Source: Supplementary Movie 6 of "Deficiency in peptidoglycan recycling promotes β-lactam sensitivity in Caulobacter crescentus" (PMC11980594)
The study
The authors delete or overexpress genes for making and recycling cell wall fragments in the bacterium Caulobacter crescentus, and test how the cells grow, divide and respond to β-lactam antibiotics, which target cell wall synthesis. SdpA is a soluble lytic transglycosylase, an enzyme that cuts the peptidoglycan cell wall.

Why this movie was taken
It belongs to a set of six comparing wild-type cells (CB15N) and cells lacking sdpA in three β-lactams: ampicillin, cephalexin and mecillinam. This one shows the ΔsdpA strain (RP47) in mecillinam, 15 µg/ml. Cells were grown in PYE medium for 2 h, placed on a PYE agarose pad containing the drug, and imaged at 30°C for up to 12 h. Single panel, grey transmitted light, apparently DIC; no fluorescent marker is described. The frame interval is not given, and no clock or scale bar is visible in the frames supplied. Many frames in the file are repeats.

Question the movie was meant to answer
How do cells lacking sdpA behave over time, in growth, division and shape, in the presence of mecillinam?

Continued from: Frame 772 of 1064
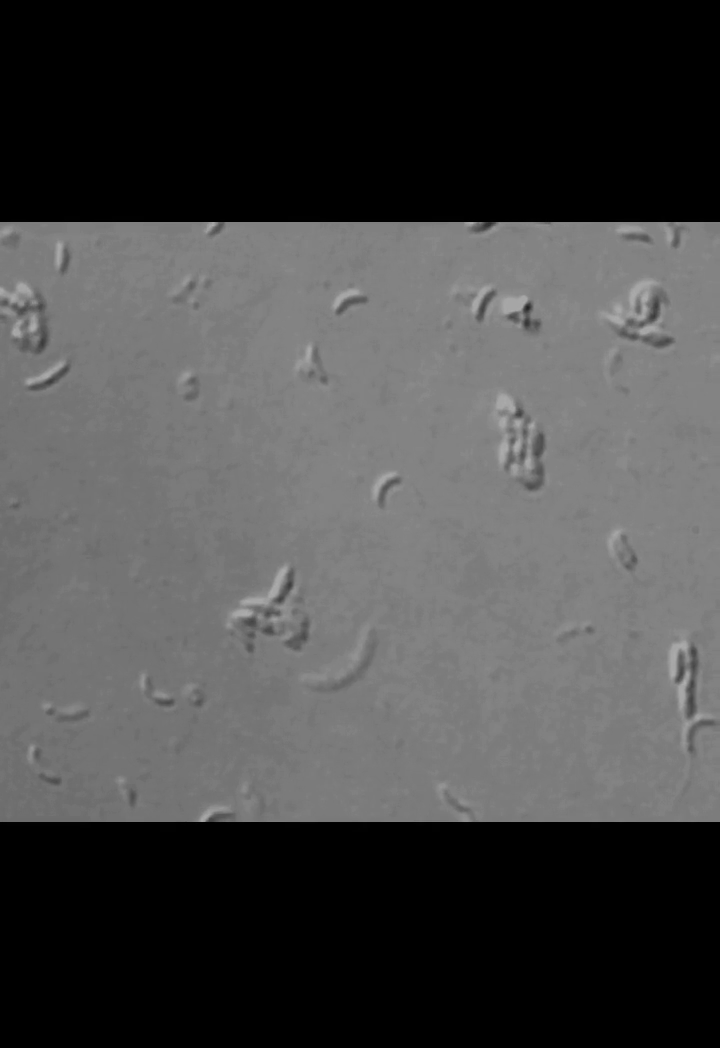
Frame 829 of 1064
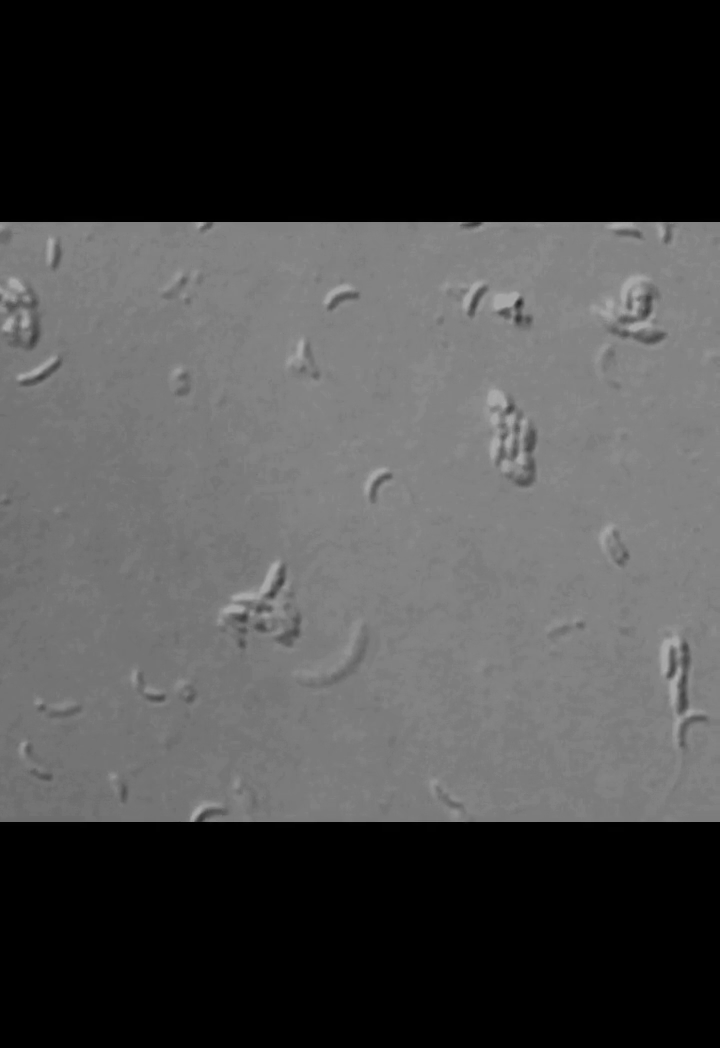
One of the two joined ΔsdpA spindles fades in this interval. From about frame 790 its dark flank weakens over several recorded moments and its outline becomes diffuse, while its partner, touching it end to end, keeps full contrast. A focus change would affect both, so the fading cell is probably losing cytoplasm, or tilting out of the plane. The loss is gradual, unlike the sudden burst of the long cell, which suggests a small leak rather than a large rupture. If the two were one dividing cell, the partner's survival would mean the cytoplasm had already been partitioned; two touching cells would look the same.

The elongated clump keeps its lobes and gains only slightly in area, so its growth is now very slow. In the curled body the inner contours shift but it does not lengthen.

The isolated crescents keep their length and curvature, and an unchanged shape cannot show that they are alive. The ghost keeps its curve, so its remaining wall is still not visibly degraded.

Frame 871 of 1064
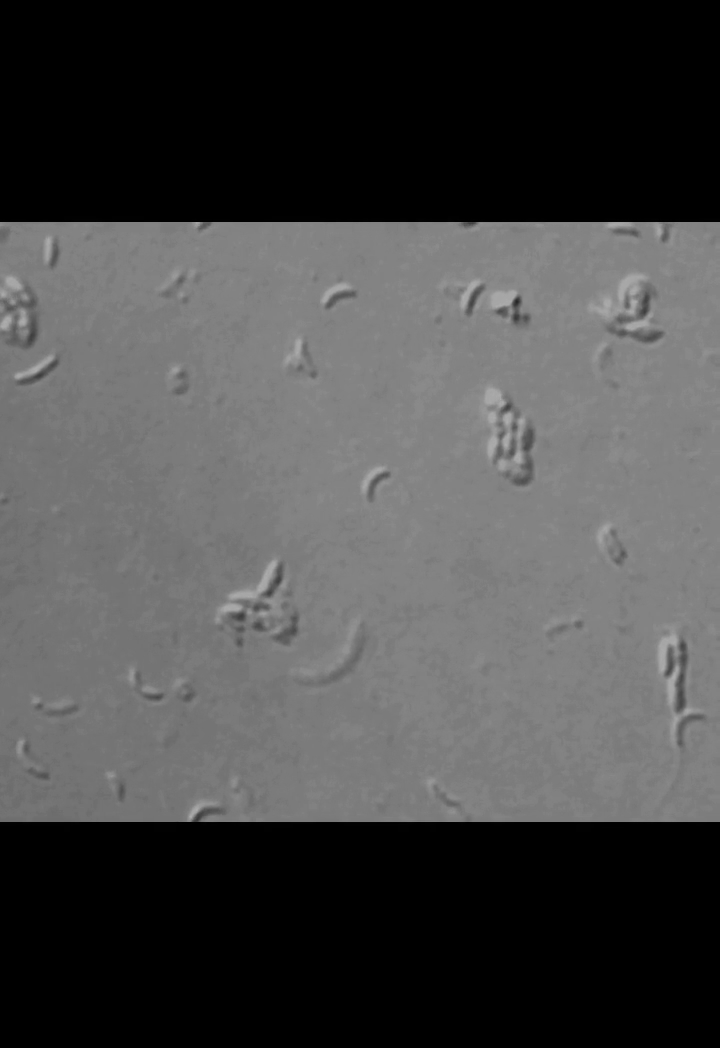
The ΔsdpA cells stay essentially static, with no resolvable elongation, division, bulging or new lysis. The isolated crescents keep their length and curvature. In the elongated clump, the furrows near one end shift slightly and a few lobes look better separated, but its size and outline hold. Its cells may be settling against one another, or their contents may be shifting, but the change is too small to separate from focus and is not swelling under PBP2 block.

One short body near the clump is broader than the crescents and has a mottled interior. It could be a cell widened by loss of PBP2-guided elongation, or two cells lying side by side; it does not widen here, so its breadth alone is not evidence for a mecillinam effect.

The three neighbouring crescents keep pale middles without separating, and the ghost keeps its curve. Continued stillness fits inactive or dead cells held in shape by intact sacculi, though little real time may have passed.

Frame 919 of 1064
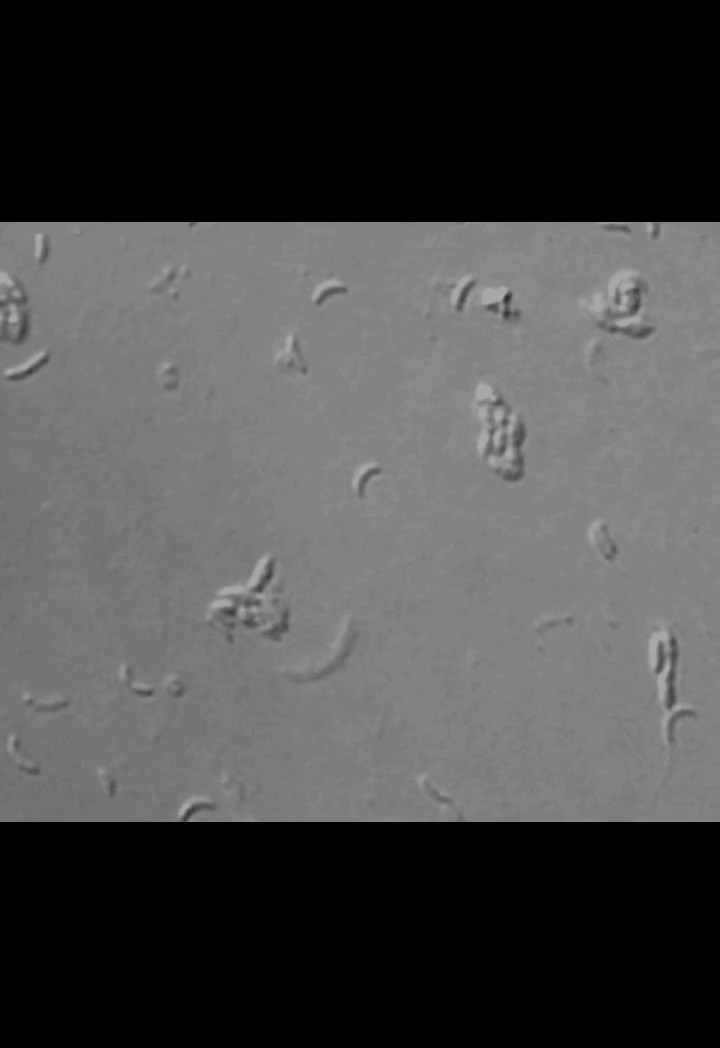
The isolated ΔsdpA crescents stay static, with no resolvable growth, division, bulging or new lysis, and the short broad body gets no wider. The elongated clump keeps its lobes and hardly gains area, so its earlier growth has almost stopped; the branched cluster may still be filling out at one end. The ghost keeps its curve, and the faded spindle stays pale beside its dense partner.

Late in the file, the crescents' stillness says more than it did in any single interval. In the companion movie, wild-type cells in the same mecillinam nearly double their area over 24 recorded moments, form new cells and keep close to their starting width, so this drug on this kind of pad does not by itself stop growth. ΔsdpA cells also grow on a pad with ampicillin. Here no crescent has grown at all over more than twice as many recorded moments. Mecillinam combined with loss of SdpA could cause that arrest, but these cells were inert from the first frame and may have died or stopped before imaging. Each condition is one field, and a drug-free ΔsdpA movie is missing.

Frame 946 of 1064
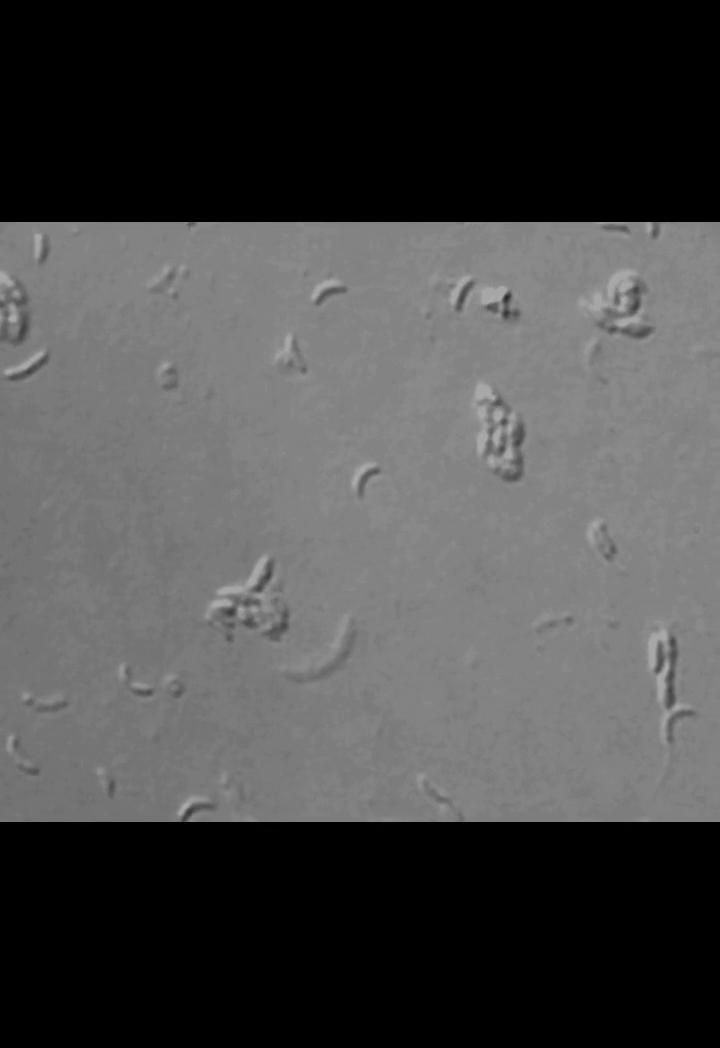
The ΔsdpA cells again show no resolvable growth, division, widening or new lysis; the interval holds only about one new recorded moment. The clump keeps its lobes and overall size, with internal contours varying no more than flicker, and the short broad body and the curled body hold their form. So short a stretch cannot show whether the clump's slow growth continues.

The ghost and the isolated crescents also keep their curves. In other work, Caulobacter sacculi stay curved even after purification, because curvature is built into the peptidoglycan as it grows. A crescent outline therefore shows that much of the wall survives, but not that crescentin is still acting, that turgor is maintained or that the cell is alive. The stillness remains compatible with either arrested living cells or dead ones.

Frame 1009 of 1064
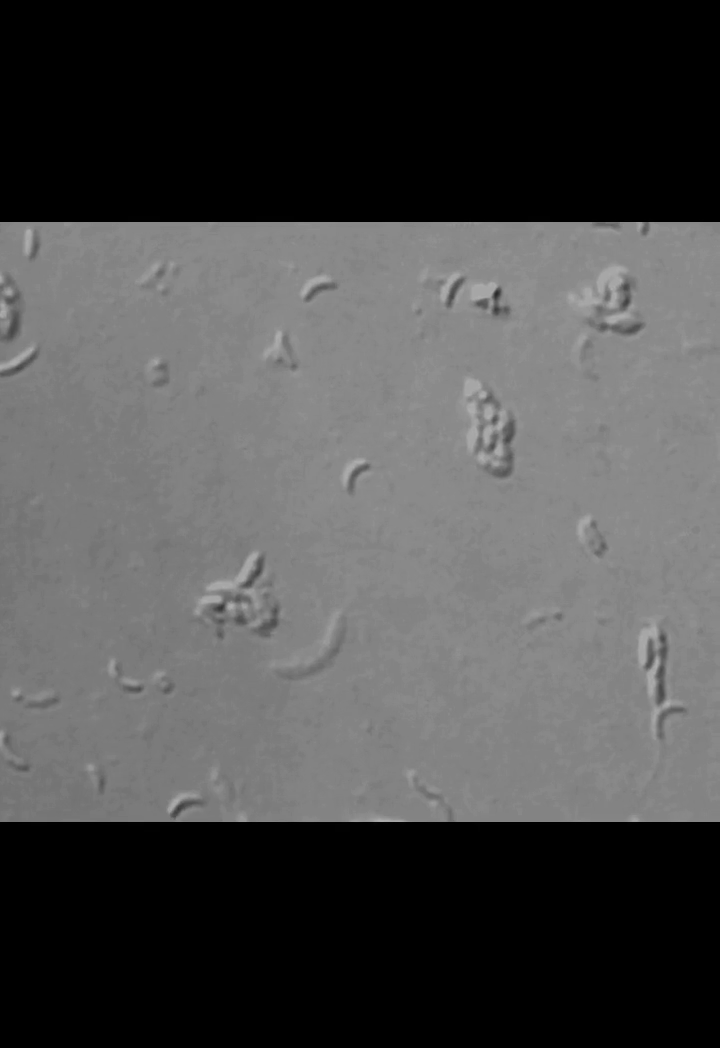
The isolated ΔsdpA crescents and the short broad body keep their size, with no resolvable growth, division or widening. The faded spindle beside the curled body loses still more contrast and spreads into a diffuse patch, while its dense partner keeps its edge. This continued, one-sided loss supports a slow leak over a focus change.

The elongated clump keeps its outline and rounded lobes; a small round knob becomes more distinct beside its upper lobe, perhaps a bleb or the tip of a cell. Since the lobes are roughly as wide as a crescent, they could be the poles of tightly packed cells, cells rounded by PBP2 block, or blebs. Rounding driven by continued wall growth should make the lobes enlarge, and they barely do, so any such growth has stopped or is too slow to detect here.

The ghost's kept length and curve show that whatever hydrolases remain without SdpA have not visibly dismantled the wall. Whether the intact-looking cells are arrested or dead stays open.

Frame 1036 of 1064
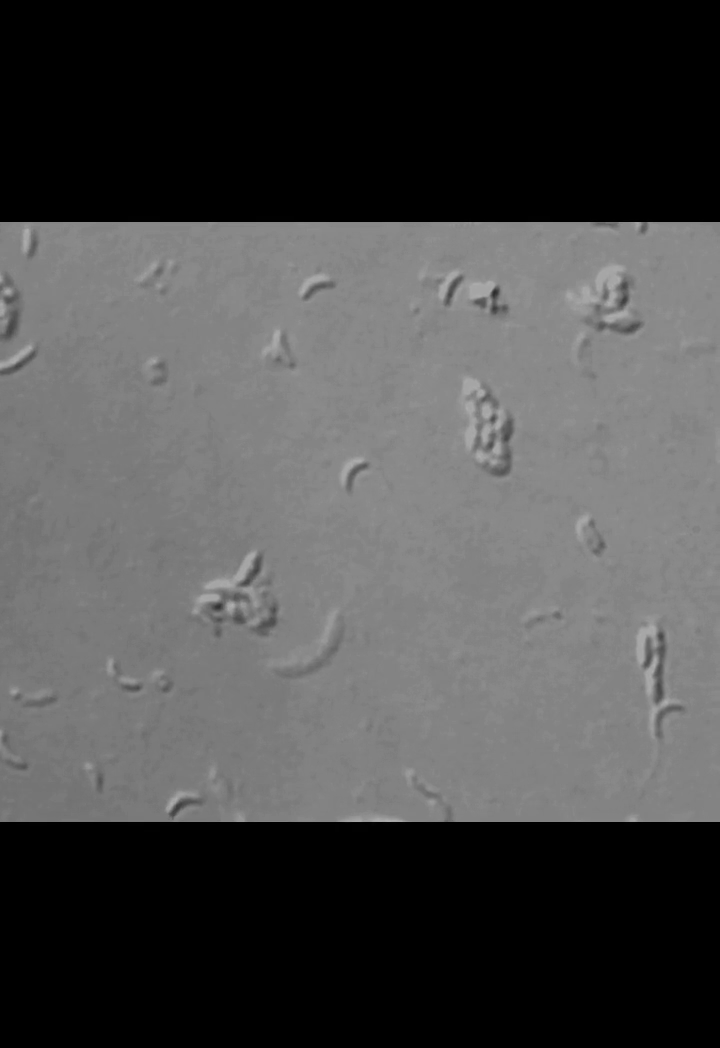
The ΔsdpA cells remain nearly static, with no resolvable growth, division, widening or new lysis over the one or two new recorded moments here. The elongated clump's lobes, the isolated crescents, the short broad body and the ghost keep their form, and the small common displacement is drift. Only the faded spindle continues to pale.

The probable stalk on the curved cell adds one more growth site to check. Caulobacter lengthens its stalk by inserting new peptidoglycan near the stalk base, and in other work mecillinam largely blocks this, implicating PBP2 (PMC6373972). The thin tail shows no measurable lengthening here, which fits blocked PBP2 but equally a cell that is arrested or dead, since its body does not grow either.

So near the end of the file, neither elongation, septation nor stalk growth is visibly active. That is broader than loss of PBP2 function alone would predict, but an exhausted pad or accumulated damage would do the same, so the late halt cannot be assigned to mecillinam or to loss of SdpA.

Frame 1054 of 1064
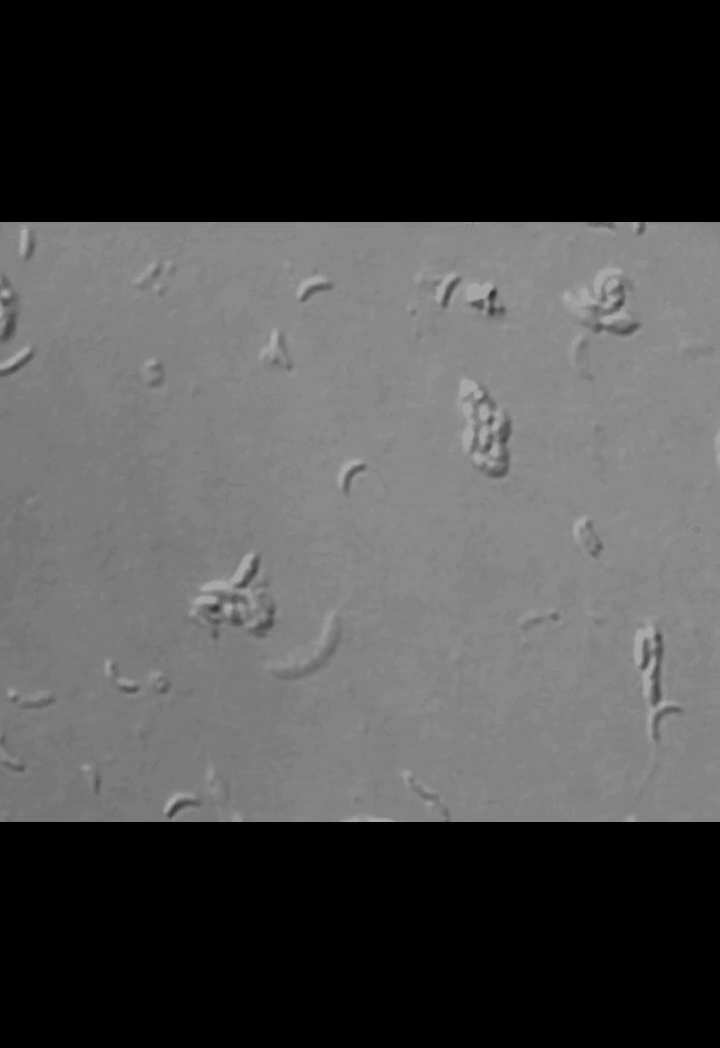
The ΔsdpA cells end much as they have been, with no resolvable growth, division, widening or new lysis. The elongated clump keeps its lobes, the short broad body its size and the isolated crescents their outlines. Inside the curled body a ring-like contour looks clearer, but the body does not lengthen, so a small shift or focus change explains this better than growth. The faded spindle is now little more than a diffuse patch.

The lysed cell's ghost is not only longer but about one and a half times as wide as the intact crescents. It was just as wide before it burst and already at the first frame, so the sacculus did not spread on lysis; the cell was unusually large beforehand. With β-lactams in other bacteria, killing rises with growth rate and lysis becomes likelier as a cell elongates (PMC10333910). This cell had probably grown more than its neighbours before it failed, while the crescents' inactivity may have spared them. Its breadth would fit PBP2 block, but it arose before the recording, so one ghost cannot show that mecillinam or SdpA loss caused the lysis.

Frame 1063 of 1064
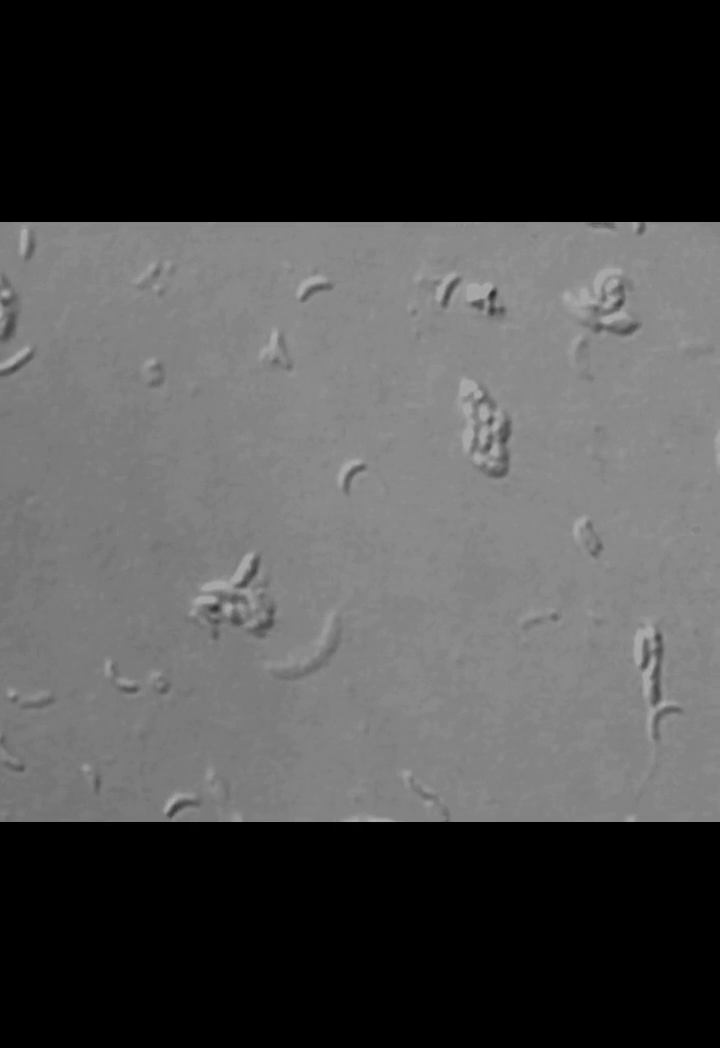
The ΔsdpA cells do not change in this last stretch, which repeats essentially one recorded moment and so carries no new evidence.

Across the whole file, the population ends divided. The elongated clump has nearly doubled its area and become lobed, and other clusters have gained area and cell bodies, with most of that growth in the first half. The isolated crescents have not grown, widened or divided at all. One long, wide cell bulged and burst, leaving a ghost that still keeps its curve, and one of two joined cells faded slowly. No division could be followed to separation, although the extra bodies in clusters may be daughters.

Broad lobes in the growing clusters fit wall growth without full PBP2 guidance; complete stillness in the crescents fits arrest or death, and shape alone cannot show which of them could recover if mecillinam were removed. Wild-type cells in the same drug grow and multiply in the companion movie, so the poor growth here may reflect the missing SdpA, but without a drug-free ΔsdpA field this stays unproven.

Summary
Caulobacter elongates when the MreB/PBP2 machinery inserts peptidoglycan while hydrolases cut old strands. Here SdpA, one cutter, is missing and mecillinam mainly blocks PBP2. Times are file frames; the file holds only about 73 distinct moments, one every 15 frames or so, and their interval is not given (about 10 min if it spans the full 12 h).

The population split. Clustered cells grew: the elongated clump nearly doubled its area, fastest between about frames 200 and 470 and slowly after 640, and became lobed; two other clusters gained area and cell bodies. Slow growth, perhaps with misdirected widening, best explains this, although unresolved divisions and packing contribute. Isolated crescents never changed.

One long cell, wider than the crescents from the start, grew a bulge on its inner curve and burst in one recording step around frame 152, leaving a curved ghost. One of two joined spindles faded gradually from about 790 to the end, probably by leakage. Pale mid-cell regions in some crescents reflect their orientation and focus, not lost cytoplasm.

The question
The movie answers partly. ΔsdpA cells respond unevenly to mecillinam. Clustered cells enlarge and become broad or lobed (frames 94, 409, 637), consistent with growth without full PBP2 guidance, then nearly stop. Isolated crescents keep their length, width and curvature (1 to 1063), so they are arrested or dead. No division could be followed to separation, although extra bodies in clusters may include daughters. One cell bulged and lysed (about 152) and another probably leaked (790 to the end). In the companion movie, wild-type cells in the same drug nearly double in area within 24 recorded moments and multiply at near-constant width; ΔsdpA cells also grow in ampicillin. ΔsdpA therefore does visibly worse in mecillinam in these fields, but with one field each, unequal starting health and no drug-free control, the movie cannot prove that losing SdpA increases sensitivity, nor assign any single lysis to mecillinam.

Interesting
1. Clustered cells enlarged while isolated crescents stayed inert from the first frame. Cells attached by holdfasts may differ in stage or viability, or the isolated cells may have died before imaging. The contrast is fairly sure, though one late-arriving group of joined cells did not grow either; its cause is not known. Test with a viability dye, fluorescent D-amino acids and drug washout, with and without mecillinam.

2. The lysed cell bulged at one spot before bursting, and its ghost kept its length, width and curve to the end. Local wall failure, with little later digestion of the sacculus, would explain both; lacking SdpA might slow digestion. The sequence and persistence are sure, SdpA's role speculative. Compare ghost lifetimes in wild-type, ΔsdpA and complemented cells, labelling the wall.

3. One joined spindle faded while its partner stayed dense (frames 773, 833, 1063). If they were one dividing cell, its cytoplasm was probably already partitioned, protecting the partner; two touching cells would look the same. The asymmetry is sure; leakage is likely but tilting out of the plane is possible. Test with a membrane dye, propidium iodide and photobleaching of cytoplasmic GFP.

